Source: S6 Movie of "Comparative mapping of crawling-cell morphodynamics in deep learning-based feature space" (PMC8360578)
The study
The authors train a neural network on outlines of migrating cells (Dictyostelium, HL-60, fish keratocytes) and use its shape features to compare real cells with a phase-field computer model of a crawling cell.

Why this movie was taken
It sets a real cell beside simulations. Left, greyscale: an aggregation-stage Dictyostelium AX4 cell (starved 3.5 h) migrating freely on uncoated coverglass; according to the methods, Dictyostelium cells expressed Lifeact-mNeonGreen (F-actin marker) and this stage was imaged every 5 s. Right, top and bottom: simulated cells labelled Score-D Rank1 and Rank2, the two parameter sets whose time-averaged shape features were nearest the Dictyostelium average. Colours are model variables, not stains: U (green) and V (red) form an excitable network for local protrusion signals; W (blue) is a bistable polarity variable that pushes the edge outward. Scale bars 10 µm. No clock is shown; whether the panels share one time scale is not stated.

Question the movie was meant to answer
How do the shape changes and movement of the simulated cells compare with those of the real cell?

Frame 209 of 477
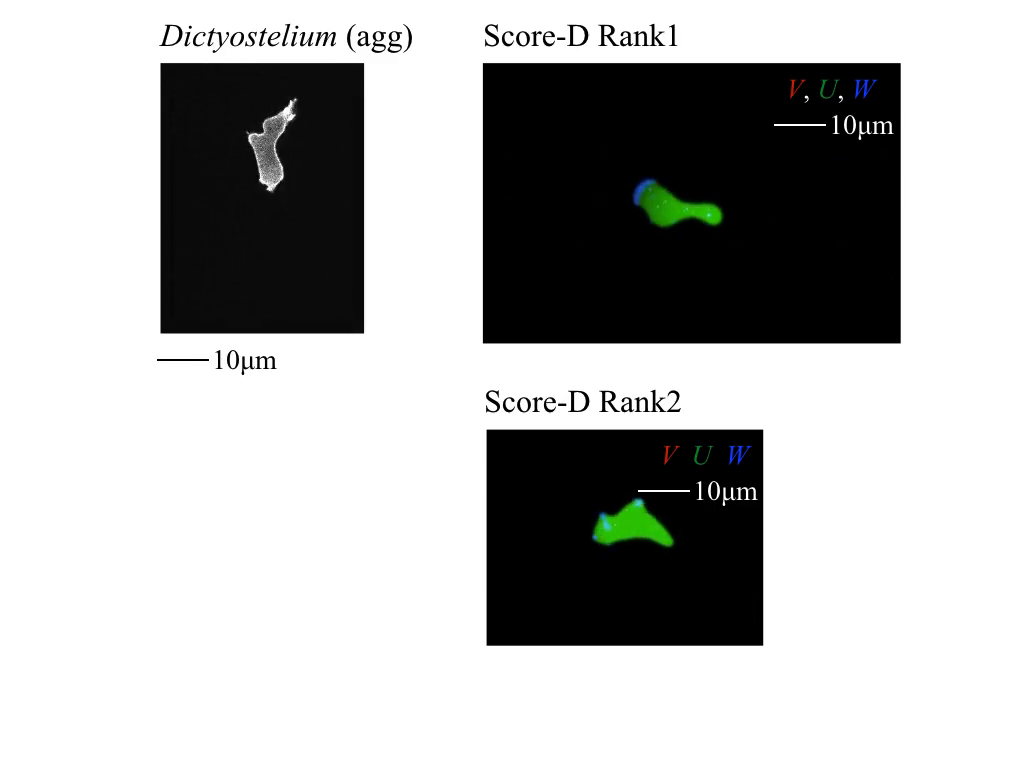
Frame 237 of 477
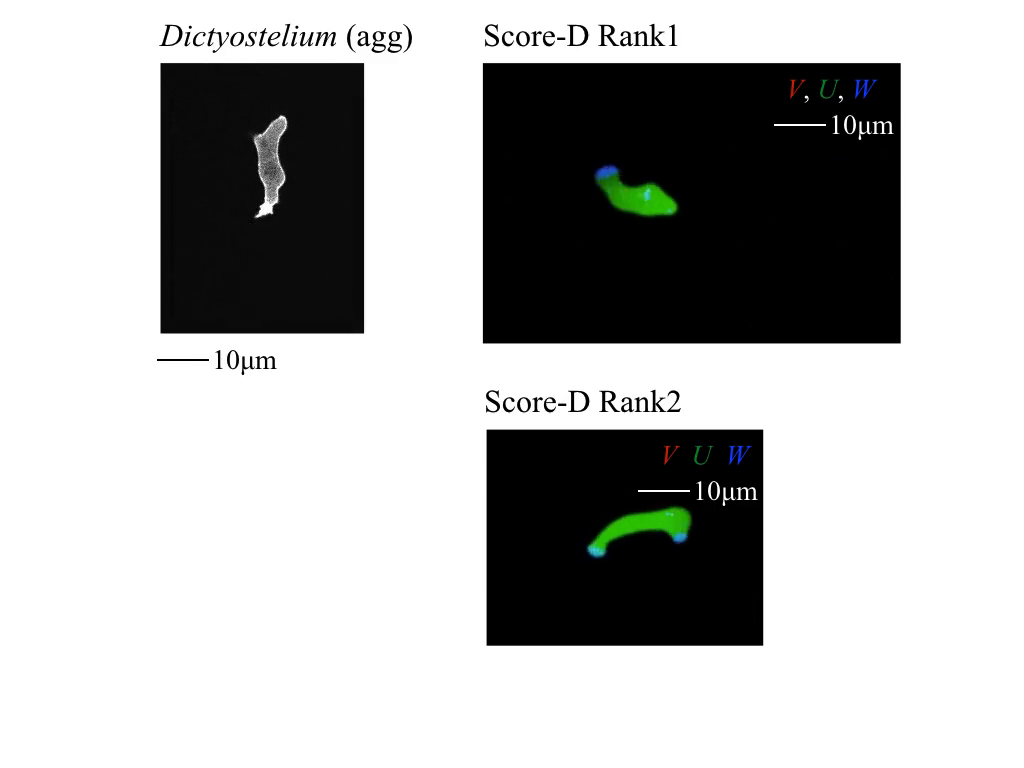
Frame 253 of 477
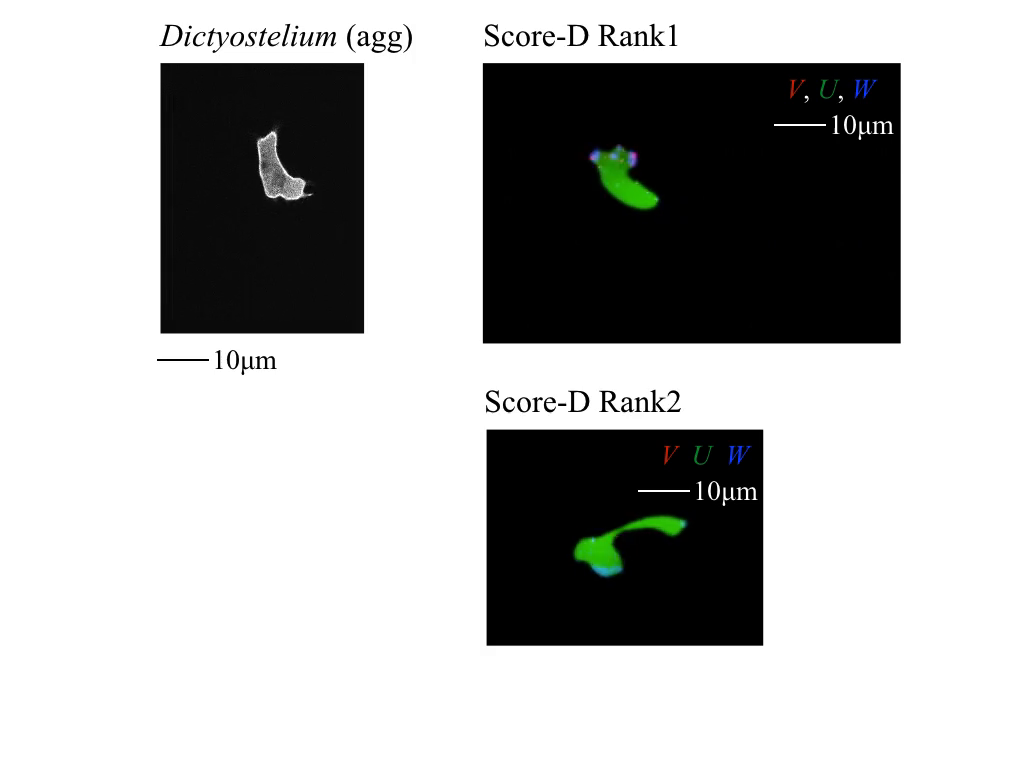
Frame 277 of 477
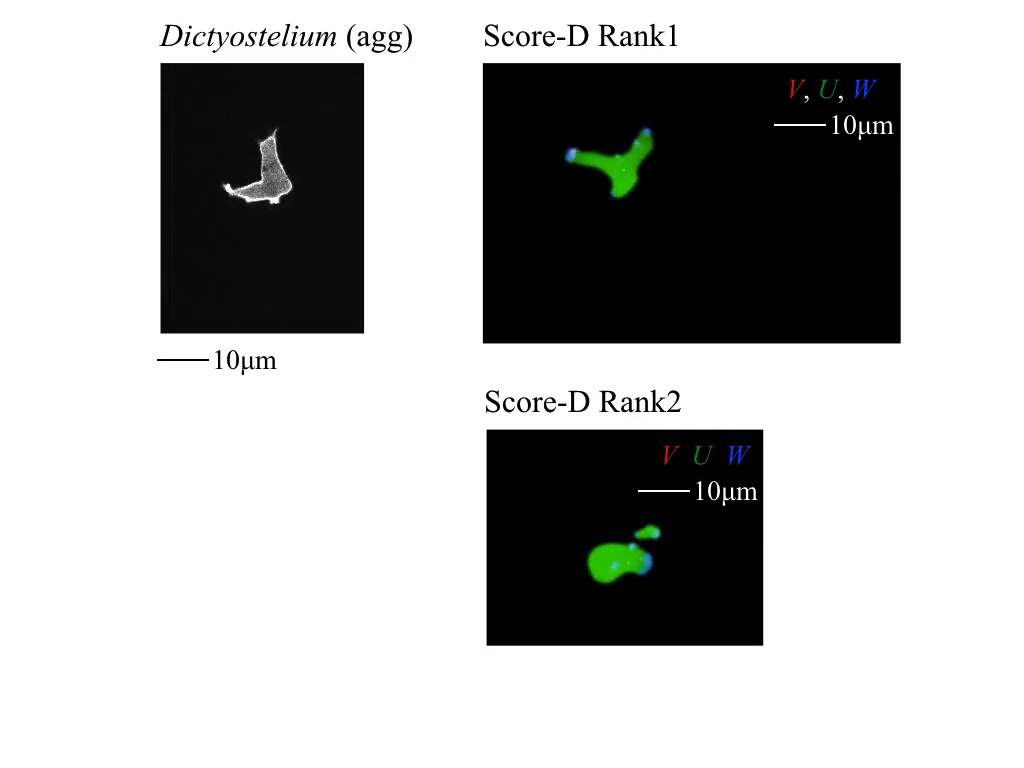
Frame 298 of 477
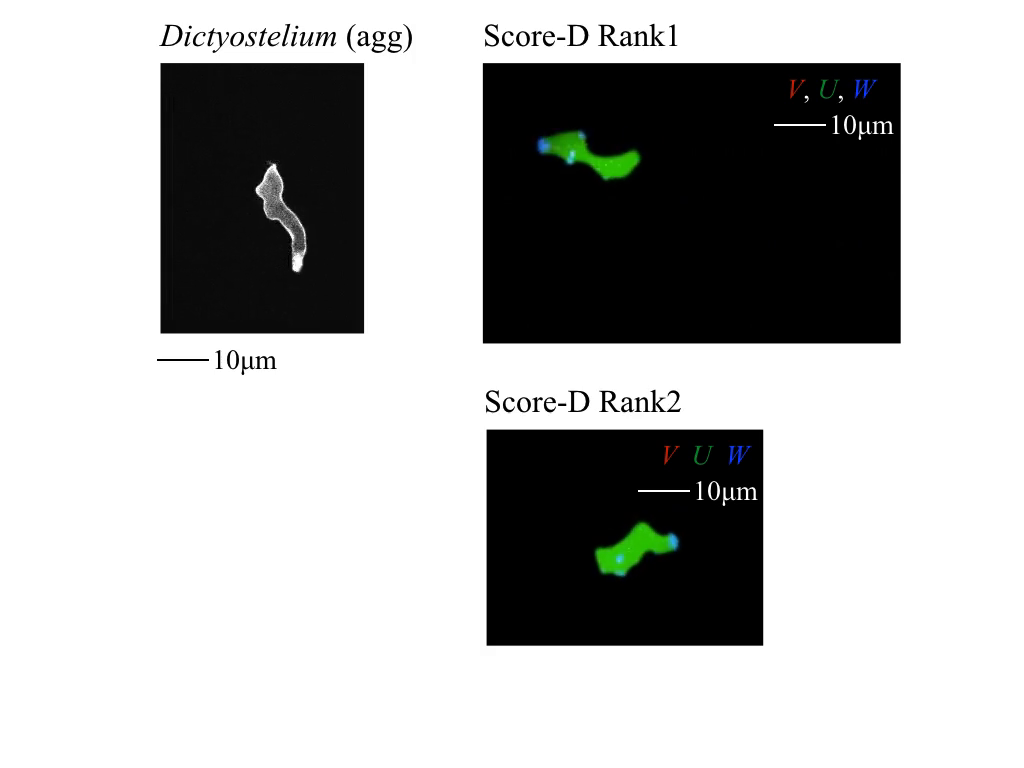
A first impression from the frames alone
A pseudopod dies in two steps: it stalls by itself, then retracts when its successor grows. Seen: advance stops, and in most cases Lifeact falls to a rim, before another front is visible. Most shortening of the old arm comes later, as the new front fills. In 210-237 Lifeact loss also waits for the successor. Inference: local actin assembly expires autonomously, while retraction is set by whole-cell coupling such as volume, tension or a shared actin pool. A simple winner-kills-loser view would merge these steps. Fronts overlap in 417-448, so the order is not universal.

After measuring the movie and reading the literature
Cell arms stall before a new one grows
In one crawling amoeba, 14 of 16 arm stalls were followed by more growth elsewhere than had preceded them, and the stalled arm usually began pulling back at once rather than waiting for its replacement.

What cannot be settled comes first. The proposal that an arm stalls by itself, and that its retraction is set by a successor, needs a Ras or PIP3 reporter and a way to block the successor. Neither exists in this movie. What can be tested is order, in one cell.

The first reader saw an arm die in two steps: stall with actin loss, then retraction as its successor grows. I tracked the tips through 239 unique images, about 5 s apart by the Methods, and found 16 stalls.

The first step holds for most of them. Growth elsewhere was higher in the four images after the stall than in the four before in 14 of 16 events, 2.14 against 0.68 square microns per image. Growth before the stall was lower than in all 2000 random draws. Tip Lifeact was lower at the stall than two images earlier in 12 of 16, though its partial rebound suggests thin tips cause some of the dip. Against this, two stalls showed no later rise, and a distant onset preceded three stalls, including 301, the reader's cleanest case. Bright patches elsewhere preceded half the stalls.

The second step is mixed. More shortening came after successor onset in 11 of 16, and the rate was faster after onset in 10 of 16, or 8 of 13 when timed from maximum length. But retraction begins in the first image after the stall and is fastest in the second, before growth elsewhere peaks. Pooled rates are the same before and after, 0.43 and 0.41 microns per image, and 6 of the 10 longer gaps lost over half a micron before the successor began. Frames 299-325 and 205-241 look like waiting; 326-351 is mixed and 449-477 cannot test it.

Retraction scales with simultaneous growth elsewhere, but near-constant area would produce that without any signal to the old arm.

A second recording, S1, gave the same order in 8 of 9 events with a coarser test and uninspected segmentation.

The source paper shows this cell type in Figs 1 and 4 and does not time these events in what I read; its model drives retraction by area conservation alone. The nearest paper opened, PMC7725310, already reports that stopping is independent of other pseudopods and that starting resumes within seconds of a stop. PMC2668753 describes the old pseudopod merging with the body as the new one fills. What remains is the kinetics of the old arm against its successor, and the evidence for gating there is weak. I score it low.

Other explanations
(a) Winner kills loser: a new front stops the old one. For: remote onsets before 3 of 16 stalls, bright remote patches before 8 of 16, and cells carry several Ras-GTP patches. Against: remote gain before stalls is below random times. Needs a Ras/PIP3 reporter, so not excluded; about 15%.
(b) Retraction gated by the successor beyond area conservation. For: 10 of 16 faster after onset, 299-325 and 205-241. Against: recoil fastest at +2 images, equal pooled rates, 6 of 10 longer gaps losing more than 0.5 um first. Needs a blocked successor; about 12%.
(c) Arithmetic of near-constant area: gain must be matched by loss somewhere. Probably explains most of the dose-response; it does not say which end retracts, and was not separated from (b).
(d) Measurement: thin filopod tips exaggerate early retraction and the Lifeact dip; stall is set 0.4 um before maximum, which lowers early rates; saturation and one focal plane hide weak fronts. Affects individual events; about 10% that it creates the averaged order. These overlap and do not sum to one.

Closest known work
Nearest: PMC7725310 (opened), about 4000 pseudopods: STOP is not influenced by other pseudopods and depends on the pseudopod's own size, time and rate; START is inhibited about 3.5-fold during another's extension; half of cells without a pseudopod restart about 4 s after STOP. Same as step 1 with a far larger sample. Differs: passages read do not follow tip Lifeact or old-arm length against the successor; that is all that is left as new, and here it is weak.
PMC2668753 (opened): growth stops within 1 s, next start about 3 s later on average, inhibited 60-70% during growth; in most splits the cell body flows into the new pseudopod and the old one merges with it. Same order and qualitatively near step 2; no arm-length kinetics in passages read.
PMC7465517 (opened): usually one F-actin pseudopod but several Ras-GTP patches; shows why pre-actin rivalry is not excluded.
PMC3310873 (abstract only): model with global inhibition of new pseudopods while one is active.
PMC5636814 (abstract only): surface area constant in migrating flattened Dictyostelium.
PMC4900667 (abstract only): tension as long-range inhibitor in neutrophils.
PMC10150694 (abstract only): competing fronts in HL60 in forked channels.

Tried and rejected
Could not be run: Ras/PIP3 co-imaging, stopping a successor, many cells. The first remote-growth detector fired almost continuously and was replaced. The strict signed-onset detector misses slow fronts: none found near stalls 251 and 401, and only at +14 for 239, where a front is visible by frame 245. The whole-cell bright-Lifeact trace leads gain and loss by 1-2 images and does not separate the steps. Simulated cells gave only 4 and 5 events, too few. One low-Lifeact track (15) was dropped and double-counted peaks merged by hand-set rules. Checks gave no data.

